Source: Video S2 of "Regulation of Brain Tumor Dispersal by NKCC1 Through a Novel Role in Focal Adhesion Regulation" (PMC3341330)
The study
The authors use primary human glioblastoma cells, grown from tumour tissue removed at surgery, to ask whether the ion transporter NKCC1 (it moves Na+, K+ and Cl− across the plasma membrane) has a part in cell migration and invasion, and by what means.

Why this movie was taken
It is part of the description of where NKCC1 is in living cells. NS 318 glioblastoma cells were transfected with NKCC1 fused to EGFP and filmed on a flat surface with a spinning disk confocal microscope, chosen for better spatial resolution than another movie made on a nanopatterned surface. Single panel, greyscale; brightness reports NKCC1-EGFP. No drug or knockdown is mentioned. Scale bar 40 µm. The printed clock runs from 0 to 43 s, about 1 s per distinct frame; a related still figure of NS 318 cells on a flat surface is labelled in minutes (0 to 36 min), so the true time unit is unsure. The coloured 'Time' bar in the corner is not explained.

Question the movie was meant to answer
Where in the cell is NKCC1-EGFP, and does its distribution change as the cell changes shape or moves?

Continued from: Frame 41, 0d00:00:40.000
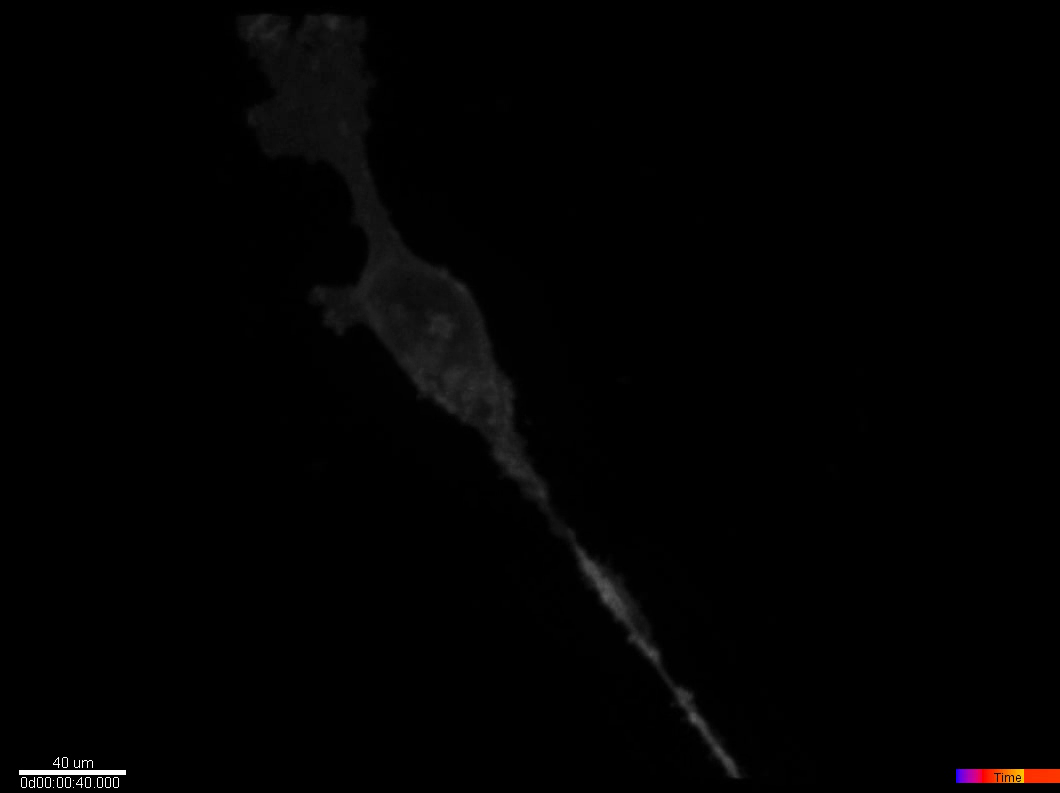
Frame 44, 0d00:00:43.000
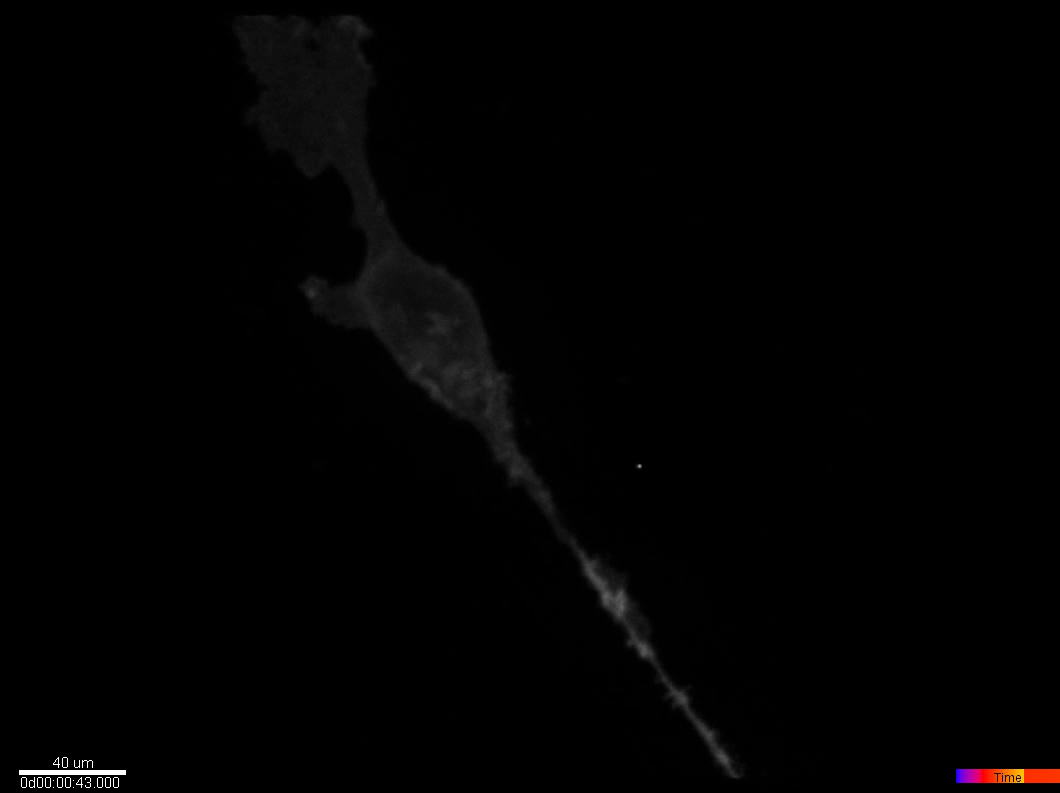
The cell is still exploring rather than migrating: its edges protrude and fold while the nuclear region stays put. The notch between the two front lobes mostly fills in, and at 43 s a lobe about 7 µm long pushes from the rear margin toward the body. NKCC1-EGFP stays dim and nearly even across this flat sheet. The side process fuses its fork into a hook, then regains a bright, crumpled tip.

The long process buckles part of its streak into a bright crosswise fold beside the persistent fan, so crumpling probably adds to signal there too. The bead beyond the fan moves another 2–3 µm back toward the body, so the buckling may come from the shaft slackening after its earlier stretch. Farther out, the knot fades and spikes reappear near the same place, which favours repeated local protrusion there.

NKCC1-EGFP thus marks membrane throughout the cell, strongest in the narrow process, with no lasting leading-edge band. Without a membrane marker, true enrichment remains unproven, and transport activity is not measured.

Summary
This spindle-shaped glioblastoma cell carries NKCC1-EGFP over its surface. NKCC1 normally imports Na+, K+ and Cl−, with water following, but the movie shows only its location. At 0 s the broad end is compact and crumpled, the body dim, and the long thin process brightest. By 7 s the crumpled pad has opened into ragged ruffles. At 11 s it is a thin two-lobed sheet; it ruffles again by 16 s, spreads sideways and back by 22 s, and extends at least 8 µm forward by 28 s, to the field edge. Its area roughly doubles, from about 1100 µm² at 0 s to 2400 µm² at 43 s, and its front ends at least 16 µm farther out. The side process grows from a thin stub into a broad-based pad. Along the long process, a spiky swelling travels outward by about 30 µm between 11 and 28 s, and a bead on the shaft drifts outward until about 32 s, then partly returns. The clock continues to 49 s: after 43 s the cell is repositioned in view, and its whole front is seen still ruffling, only a few micrometres past the old field edge. The nuclear region barely moves before that, so the cell explores and extends without clear net migration. The swelling's speed, about 2 µm per clock unit, would match actin waves in neurites (2–3 µm/min) [PMC5741660] if the clock's seconds are minutes, as is probable.

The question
The movie answers this partly. NKCC1-EGFP is seen over the whole cell, with signal consistent with plasma membrane: rims on curled edges, weak signal over flat sheets and the strongest signal in the long process (0 and 7 s). Its distribution changes with shape in two ways. Locally, folded membrane is bright and spread membrane dim: the pad at 0 s, the sheet at 22 and 34 s with bright curled corners, the nearly even sheet at 43 s. Overall, the broad end's share of the cell's visible signal rises from about 15 to 24% between 0 and 43 s, while that of the long process falls from about 31 to 23% and the body's stays near 53%. So the spreading end holds more of the signal although it is dimmer per area, and no lasting band forms along its edge. Some of this could be membrane coming into or leaving the focal plane, and both ends are cut by the field, so true enrichment of the transporter is unproven without a membrane marker. The body does not advance, so redistribution during whole-cell migration is untested. Overexpressed fusion protein may also differ from native NKCC1.

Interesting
1. The broad end doubles in area as its folds flatten and dim, yet its total signal rises by about a fifth while the whole cell's falls by about a quarter (0 to 43 s). Unfolding alone should not raise the total, so membrane carrying NKCC1 may also be added, by flow along the surface or by exocytosis, which other cells need to extend lamellipodia [PMC2925818]. I am moderately confident, because a flat sheet is also better captured in focus. Test: co-image a membrane dye in z-stacks, and block exocytosis.

2. The long process loses about 45% of its signal, against about 28% in the body. The bright part begins farther out at 34 and 43 s than at 7 s, and beads and swellings move outward before partly returning. The shaft may be stretched thin near the body, or membrane may be leaving it. I am confident of the movement, less of the cause, because focus and bleaching contribute. Test: ratio to a membrane marker, an actin reporter, and photoactivated NKCC1 in the shaft.

3. A patch over the probable nucleus is prominent at 0 s and fades; a second, roughly 18 µm away, appears by 7 s and dominates at 34 and 43 s. These could be nuclear-envelope folds, internal membranes or surface folds. I am confident of the change, not its identity. Test: z-stacks with nuclear-envelope, Golgi and surface markers.

